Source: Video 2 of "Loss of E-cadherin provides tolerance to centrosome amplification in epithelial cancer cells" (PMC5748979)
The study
The authors induce extra centrosomes in non-transformed and cancer cell lines, and test how well different cell types bring them together ("cluster" them) in mitosis and what affects this.

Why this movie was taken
It is part of the first description of how non-transformed cells divide with extra centrosomes. It shows a binucleated (tetraploid) MCF10A human mammary epithelial cell, with no gene knockout. Cells were made binucleate with dihydrocytochalasin B (DCB), an actin-depolymerizing drug that blocks cytokinesis; the methods for centrin1-GFP cells give 4 µM for 20 h, then 24 h washout before imaging. Centrin1-GFP (green) marks centrioles, and so centrosomes; H2B-RFP (red) marks chromatin. Single panel, live spinning-disk imaging, 100x objective. The methods for centrin1-GFP cells give 35 z-slices 0.5 µm apart every 40 s; that this interval applies to this two-colour file is not certain. No clock or scale bar is seen in the frames supplied.

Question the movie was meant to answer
How do the centrosomes and chromosomes of a cell with extra centrosomes behave through mitosis, and how are they arranged when the cell divides?

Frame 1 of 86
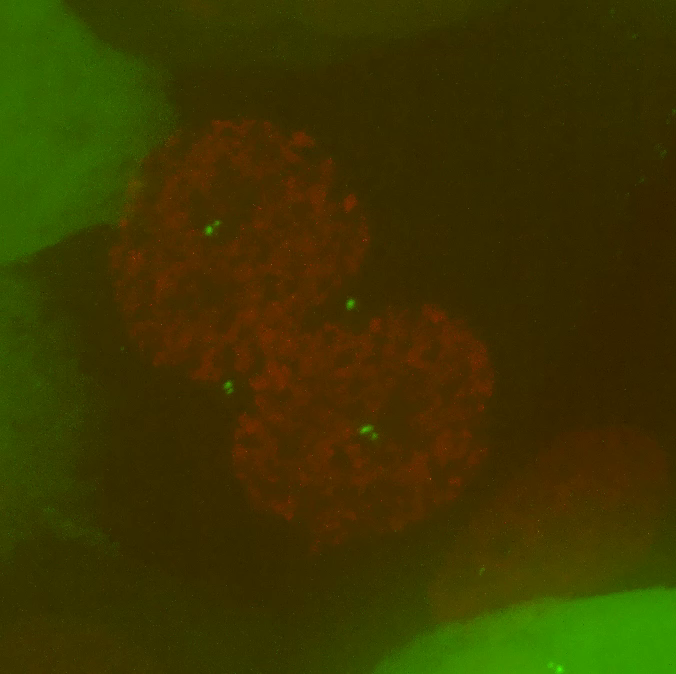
This MCF10A cell skipped cytokinesis under DCB, so it holds two nuclei and inherited two centrosomes instead of one; after duplication in S phase it should enter mitosis with four. A normal cell has two, each a centriole pair whose pericentriolar material nucleates microtubules, and their separation by motors such as Eg5 and dynein sets up a bipolar spindle. Four centrosomes could each build a pole and pull the chromosomes several ways, unless motors such as HSET/KIFC1 and cortical forces gather them into two groups. The movie tests which outcome this non-transformed cell reaches.

The cell is already in prophase: H2B-RFP shows both nuclei filled with coarse condensed threads and clumps, unlike the smooth interphase nucleus of a neighbour. Centrin1-GFP marks four separate centrosomes, three resolved as centriole doublets and the fourth as a single spot, probably a pair seen end-on, so duplication appears complete. They have already moved well apart: one lies over each nucleus, probably against its envelope if this is a z-projection, and two sit in the opposite clefts where the nuclei meet. The chromatin is still confined to two rounded, abutting or overlapping territories. Both envelopes are therefore probably intact, and the centrosomes have not yet had access to the chromosomes. Faint diffuse centrin1-GFP shows a broad, angular cell that is still spread.

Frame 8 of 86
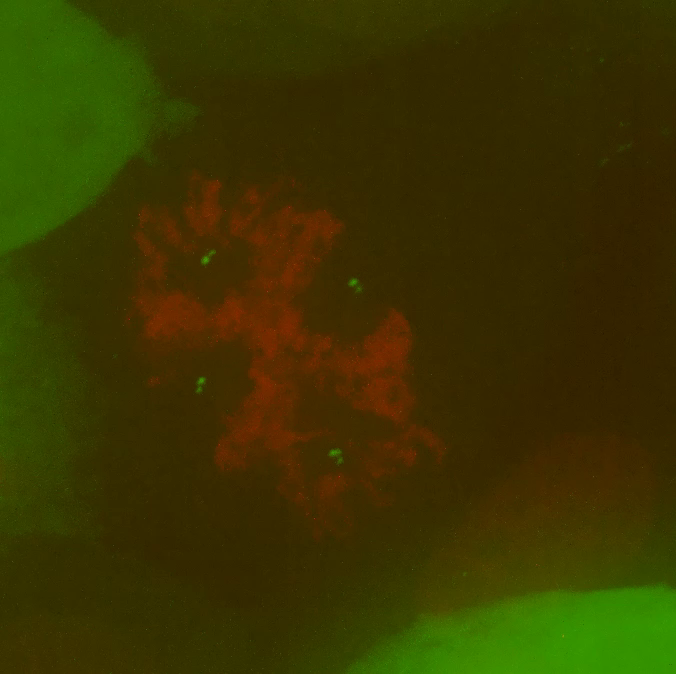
The cell has entered prometaphase, and all four centrosomes are acting as separate poles. Between frames 3 and 5 the smooth nuclear outlines collapse and the H2B-RFP chromatin resolves into thick clumps and arms. Both envelopes therefore probably broke down nearly together, as expected in a shared cytoplasm with common CDK1 activity.

The chromosomes then draw inward and clear a zone around each centrosome. Those that lay over a nucleus now sit inside rosettes with arms pointing outward, while the chromatin edge facing each cleft centrosome becomes concave. Probably microtubules capture kinetochores while chromokinesins push arms away from the poles. The two chromosome sets now join between the poles, and a small H2B-positive piece lies beyond one cleft centrosome, perhaps an uncongressed chromosome.

The poles rearrange rather than simply spreading. The cleft centrosomes move about a quarter farther apart, perhaps by Eg5 sliding or cortical dynein, but one of them and one nucleus-associated centrosome draw about a fifth closer together. The two nucleus-associated centrosomes also approach by about 15% as the envelopes break down, then regain about half of that. No two poles are close enough to count as clustered. The earlier single spot now resolves as a doublet, supporting four centriole pairs.

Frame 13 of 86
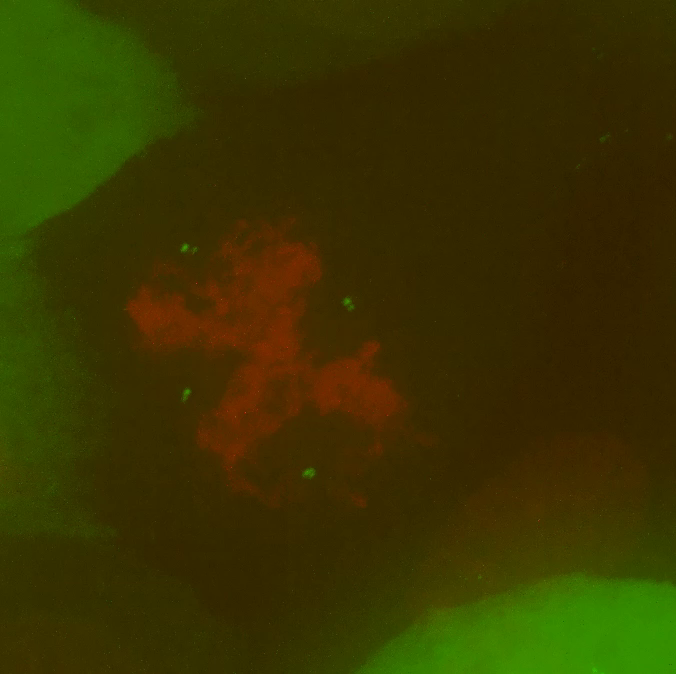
The cell is organizing its chromosomes around four poles, and clustering still has not begun. H2B-RFP chromatin gathers into four thick arms meeting near the centre, one between each pair of neighbouring centrosomes. This is what a multipolar spindle should produce, because a chromosome whose sister kinetochores attach to two adjacent poles settles midway between them.

The rosettes open on their outer sides as peripheral chromosomes move inward, probably by congression along microtubules with CENP-E and chromokinesins. One formerly enclosed centrosome moves outward and lies beyond the chromatin by about frame 12. The other still has thin strands on its far side, so congression there lags. The small piece beyond one cleft centrosome is no longer separate by frame 10 and has probably joined the main mass.

The outward-moving centrosome gains about 15–18% of its distance from both neighbours, undoing most of its earlier approach to one of them, while the cleft pair keeps its spacing. Outward forces, perhaps from Eg5 or cortical dynein, therefore probably match or exceed any HSET-driven pull together.

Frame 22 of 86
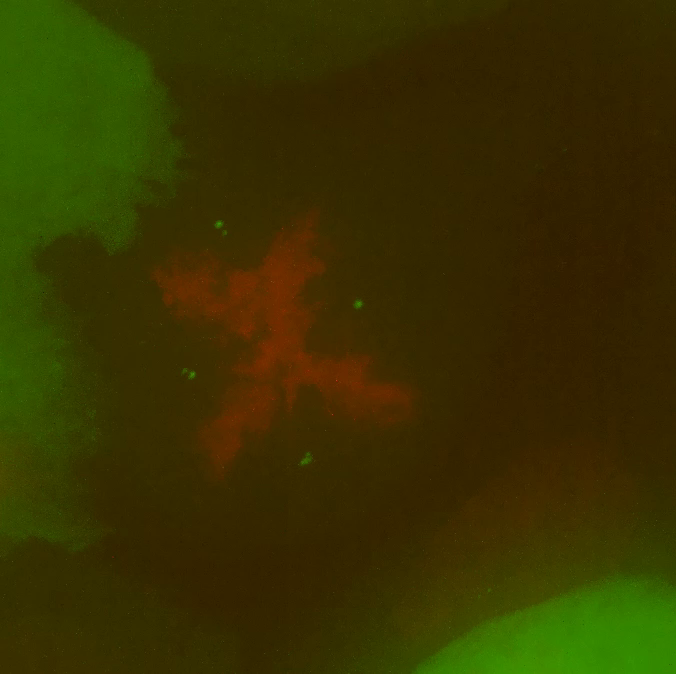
The cell is settling into a tetrapolar metaphase-like state, with all four centrosomes still working as separate poles. Congression is nearly finished: the chromosome left beyond the lagging pole persists to about frame 17 and is gone by frame 19, and that pole now lies outside the chromatin like the others. The H2B-RFP arms narrow into a sharp cross as chromosomes probably settle between neighbouring poles. A short bar joins the arms between the two cleft centrosomes, the closer diagonal pair, suggesting they share a central plate. A thin chromatin strand points toward the formerly lagging pole, perhaps a chromosome under unequal or merotelic pull.

Meanwhile the whole cell is rounding up. Diffuse centrin1-GFP shows its broad free side drawing in by about a fifth while the centre grows brighter against the surroundings, as expected when a flat cell retracts and thickens.

The gap between the pole that left its rosette first and one cleft pole narrows by about 14% between frames 15 and 20, then partly recovers; the other neighbouring gaps end less than a tenth changed, so there is no lasting clustering. The array also turns by under 10 degrees, mostly by frame 15, with both diagonals turning together, so the poles are probably linked through one spindle. Inward HSET-type forces still look roughly balanced by outward ones. Anaphase has not started.

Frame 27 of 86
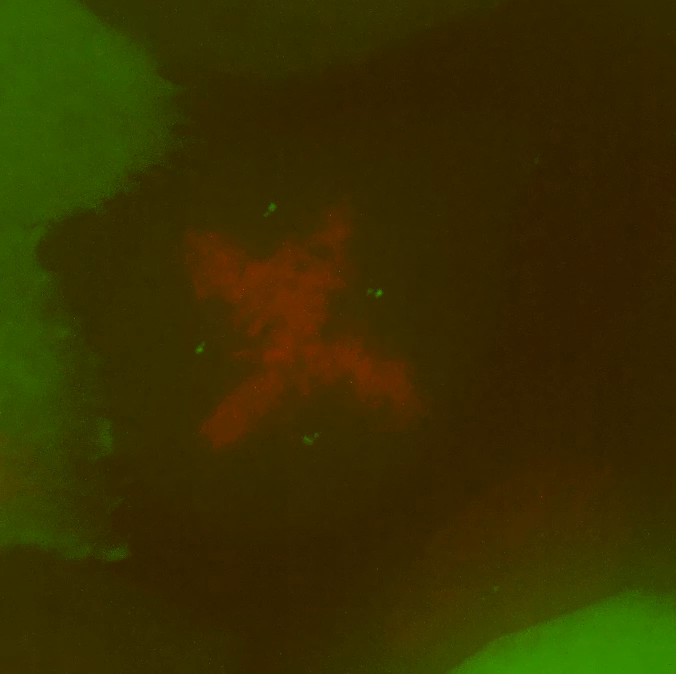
The cell may be starting to pull two of its four poles together, although the spindle is still tetrapolar. The pole that left its rosette first comes about 15% closer to one cleft centrosome, gradually at first and most sharply by frame 27, while the other three neighbouring spacings change by only a few percent. This extends a narrowing of the same gap that began after frame 15, so the approach is directional, perhaps because HSET crosslinking or cortical pulling locally overcomes outward force. A tilt in depth could also shorten the gap, so clustering is not yet established.

The chromatin between these two poles fits the approach: that arm thins toward its tip and H2B-RFP fills in near the centre, perhaps as chromosomes shift toward a plate shared by both poles. The arm between the opposite pair stays thick. The strand toward the formerly lagging pole shortens, suggesting its attachment is being resolved.

The whole array also shifts and turns, one diagonal by about 10 degrees and the other by about 5, so the poles are not moving as a rigid unit. The cell keeps rounding around the spindle. Chromatids have not separated.

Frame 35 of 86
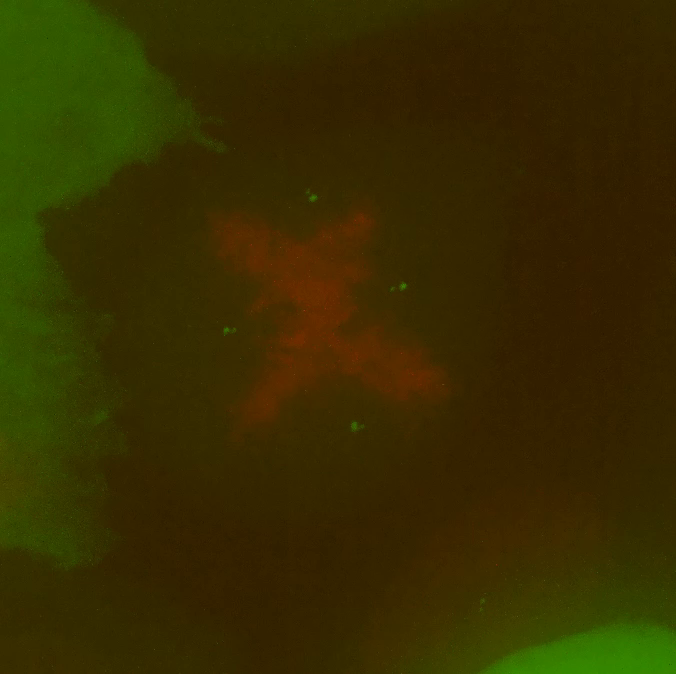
The spindle remains tetrapolar, and the possible clustering event stalls. The approaching pair of centrosomes closes by about another tenth by frames 30–31, then loses part of that gain, ending only about 6% closer than at frame 27. A steady HSET-driven merger should have kept closing the gap, so these poles are more likely held in a shifting balance of inward and outward forces.

The formerly lagging pole moves away from one cleft centrosome, widening that gap by about a tenth, and toward the other by slightly less. Probably unequal cortical or chromosome-linked forces are reshaping the array without fusing poles.

H2B-RFP chromatin keeps its cross shape, but the once rod-like arm beside the widening gap merges more fully with the centre and tapers at its tip, perhaps as chromosomes redistribute toward the shared central plate. The whole spindle shifts sideways with under 5 degrees of turning, so the poles still seem mechanically linked. Chromatids have not separated.

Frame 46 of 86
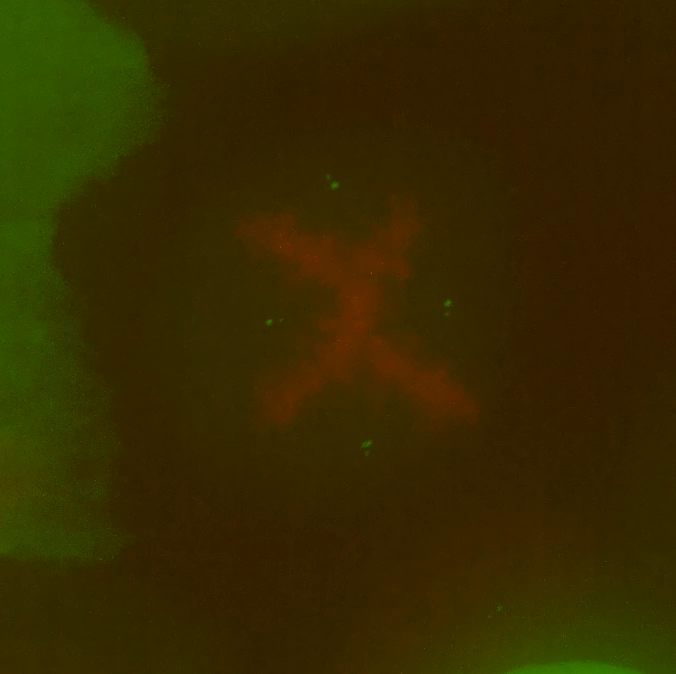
The cell has undone its only sustained hint of clustering and settled into a more even tetrapolar metaphase. The two poles that had drawn closer separate by about a third, fastest between frames 37 and 39 and then gradually. The frame 27 approach therefore looks like a transient shift rather than the start of clustering.

The four neighbouring gaps become nearly equal. The longer diagonal stretches by about 13%, while the cleft pair keeps its spacing, so outward forces, perhaps Eg5 sliding and cortical dynein, probably outweigh HSET-type crosslinking. Relaxation of a tilt in depth could explain part of this.

The cell has meanwhile almost finished rounding: diffuse centrin1-GFP now outlines a nearly circular body, and its free edge lies only a little over half as far from the spindle as in early prometaphase. Rounding gives the poles a more uniform cortex to pull on, but here it ends with them spread, not paired.

Between the cleft centrosomes, the H2B-RFP chromatin narrows into a clear bar with two arms branching from each end. This supports a plate shared by that pair, with the arms aligned between neighbouring poles. The chromatids remain together. The spindle checkpoint may be delaying anaphase, but nothing here reports its activity directly.

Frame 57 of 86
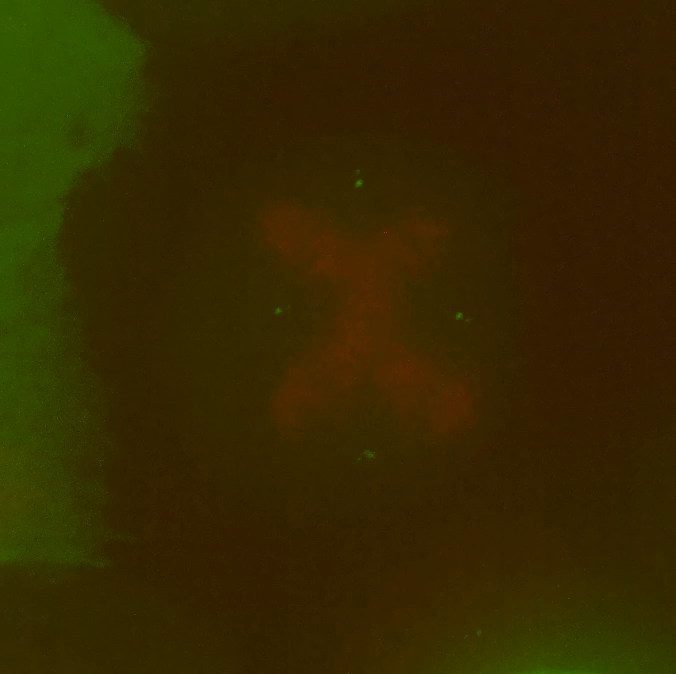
The cell has probably just entered anaphase with all four poles still separate. Until about frame 55 the tetrapolar metaphase holds, and the H2B-RFP arms stay narrow. By frame 57 every arm and the central bar broaden together and lose their sharp edges, with the bar roughly half again as wide. The centrioles stay distinct, so defocus is a less likely cause. This fits sister chromatids starting to part along all the plates at once, as expected if APC/C activates separase across a shared cytoplasm, but no clear gap between chromatid sets is visible yet.

The cleft pair draws about 6% closer by frame 50, then regains that spacing abruptly as the chromatin widens, perhaps because lost cohesion relieves inward tension on the poles. Before this, the spindle turns slightly as a unit and the forked arm straightens, probably as its last chromosomes align. With no clustering beforehand, the chromatids would be divided among four poles.

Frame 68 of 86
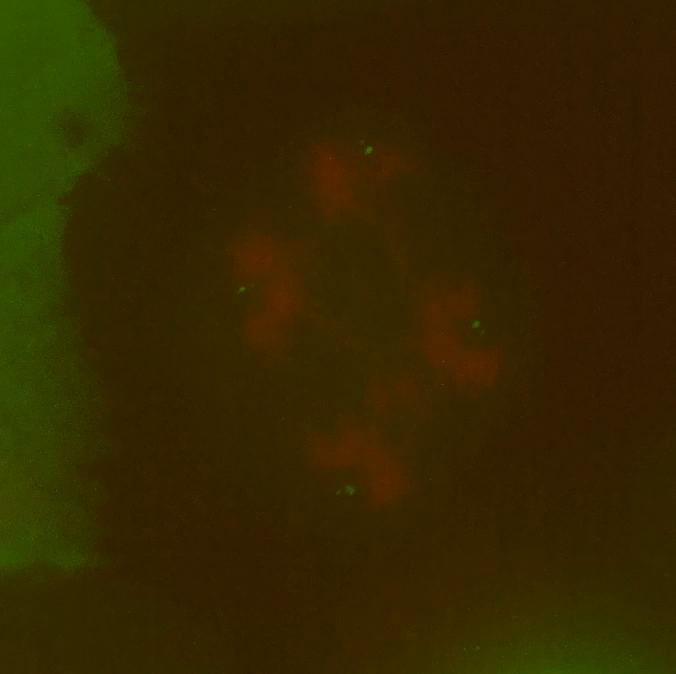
The cell has completed a tetrapolar anaphase, confirming the onset inferred at frame 57. The H2B-RFP cross broadens by frame 59, hollows out by frame 61 and resolves into four sets by about frame 63. Each set curves around its own centrosome, as expected when shortening kinetochore fibres lead with the centromeres while arms trail (anaphase A). The poles also move apart, by roughly a quarter to a third along both diagonals, mostly by frame 63 and slowly afterward. This anaphase B-like movement probably combines cortical dynein pulling with sliding of midzone microtubules.

Segregation is imperfect. A chromatin clump lags between one cleft pole and a neighbouring pole, and a thin strand still joins that same cleft set to the set on its other side at frame 68. Merotelic attachments, favoured by multipolar geometry, are a likely cause. The smallest set carries roughly three quarters of the H2B-RFP signal of the largest, so the daughters would probably be aneuploid.

The cortex is starting to respond. Diffuse centrin1-GFP shows the round cell elongating into a blunt, four-cornered outline with a corner near each pole and the first shallow indentations between them by frame 68, as expected if four midzones begin to direct furrows.

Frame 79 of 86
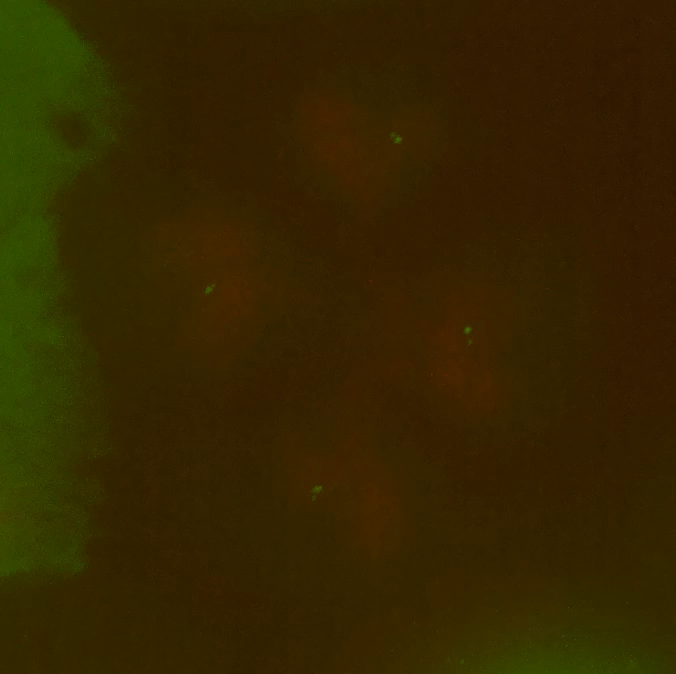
The cell has moved into telophase and is dividing four ways. The four chromatid sets lose their crescents, spread and dim until about frame 79, when each is a broad, soft mass around or beside its own centrosome. Chromatin decondensation as CDK1 activity falls, with nuclear envelopes re-forming, best explains this; bleaching could dim H2B-RFP but would not make it spread, and the centrioles stay sharp.

Furrows cut in between all neighbouring poles. Diffuse centrin1-GFP, which fills the cytoplasm, shows indentations deepening from about frame 70, four lobes by frames 72–74 and narrow necks by frames 76–78, with a faint shared centre remaining at frame 79. Actomyosin rings guided by the midzones between poles are the likely cause, although no membrane is labelled. The gap between the pole that left its rosette first and one cleft pole widens by about a quarter, mostly after frame 72, as these two daughters draw apart.

The thin strand dwindles until about frame 75. The lagging clump is drawn into a chromatin bridge by frames 72–73, and the bridge still spans two nascent daughters, fainter, at frame 79. In other cells chromatin trapped in the division plane delays abscission through Aurora B (PMC3411112); nothing here reports that checkpoint.

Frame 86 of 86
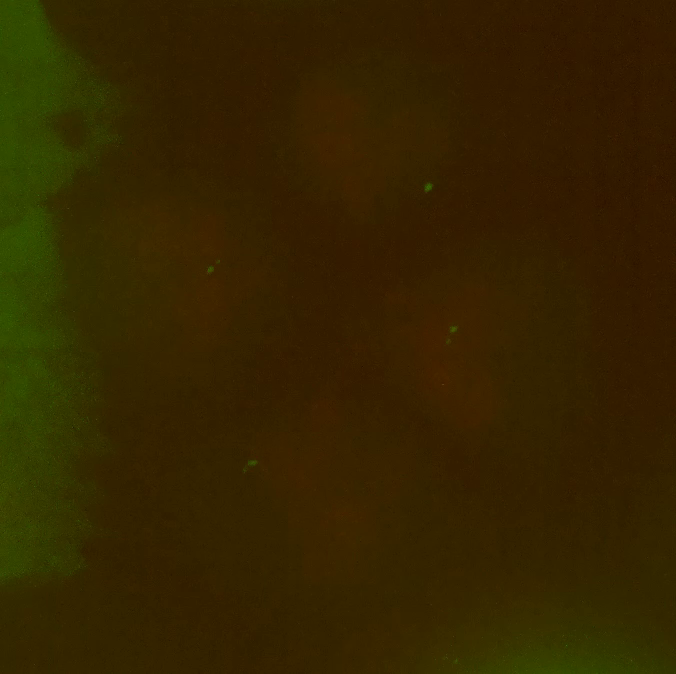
The cell has progressed to four nearly separate daughter compartments, each with one chromatin mass and one centrosome. The diffuse centrin1-GFP signal in the shared centre falls close to background by about frame 83, so the furrows have probably ingressed almost fully; with no membrane marker neither complete cytokinesis nor abscission can be confirmed. The remaining chromatin bridge fades from view by about frames 82–83, whether broken, retracted or merely too dim. H2B-RFP spreads and fades further as chromatin decondenses, though bleaching may contribute.

The centrosomes are now repositioning independently of the chromatin. The two on the longer diagonal start slowly and move faster after frame 81: one leaves its chromatin mass and reaches the rim of its own compartment facing a neighbouring daughter, shortening that gap by nearly a third, while the other slides sideways beyond its chromatin edge. The chromatin masses hardly follow, so this is not late clustering. Spindle disassembly probably frees the asters, which dynein or microtubule pushing can then move. In other MCF10A cells in telophase, centrosomes or centrioles often travel along the new nuclear envelope, usually toward the intercellular bridge, but a centriole reached the bridge in only 3 of 11 (PMC2893098). The first path could fit this, though no bridge is marked.

Thus this non-transformed cell never clustered its centrosomes and segregated its chromosomes four ways.

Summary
After DCB blocked cytokinesis, this MCF10A cell entered mitosis with two nuclei and four centrosomes, each probably a centriole pair. It was already in prophase, with the centrosomes well spread, in frame 1. Both envelopes probably broke down at frames 3–5, exposing the chromosomes to four microtubule-organizing poles. Congression gathered the chromosomes into four arms by frame 13 and a sharp cross by frame 22, with a short central plate between the closer, cleft pair of poles. The spread cell rounded up slowly, mostly between frames 13 and 46. The poles shifted but stayed apart, probably because outward sliding and cortical pulling balanced or exceeded HSET-type crosslinking. Anaphase probably began near frame 57. The chromatin formed four sets by about frame 63, with a strand that lasted to about frame 75 and a lagging clump that became a bridge until about frame 82. The outline turned four-cornered by frame 68, furrows made four lobes by frames 72–74, and the shared centre emptied by about frame 83. If frames are 40 s apart, as on the clock of another centrin1-GFP MCF10A movie from this study, envelope breakdown to anaphase took about 35 min of a 57 min movie.

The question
The movie clearly answers the question for this cell: it does not cluster its centrosomes. Four separate centrosomes surround a cross-shaped metaphase (frames 22–55), and each receives its own chromatin set (frames 63–68). One pair approaches between frames 15 and 31 but is well apart again by frame 46. Division is largely answered: diffuse centrin1-GFP shows four furrows and four nearly separate compartments, but no membrane marker confirms abscission. One cell cannot show how often MCF10A cells cluster, and centrin and H2B cannot show which forces or adhesions prevent it.

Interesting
1. The centrosomes spread before envelope breakdown and largely kept their neighbour relationships. Early spread alone probably does not prevent clustering: in the study's Video 1, another binucleate cell starts with four centrosomes at least as far apart for its nuclear size, yet gathers them into two pairs. In other lines high Eg5 and KIF15 favour multipolar division of tetraploid cells, and partial Eg5 inhibition restores bipolarity (PMC11287020). Testing the same in MCF10A would show whether outward sliding holds these poles apart.

2. Two poles approached while the cell was rounding, then separated by about a third (frames 35–46). Clustering forces may be present but too weak to hold poles together. I am moderately sure of the approach, as tilt could contribute. Measure three-dimensional distances, then overexpress or inhibit HSET, or alter cortical contractility, rounding or cell–cell adhesion.

3. After segregation, the two long-diagonal centrosomes moved off their chromatin, one to the rim of its compartment facing a neighbouring daughter (frames 81–86). Spindle disassembly may free them, or one may be approaching an intercellular bridge, which centrioles do in some MCF10A cells (PMC2893098). The movement is clear, its purpose unknown. If cytokinesis failed, this could also pair centrosomes within one daughter. Follow longer with membrane, microtubule and midbody markers, and inhibit dynein after anaphase.

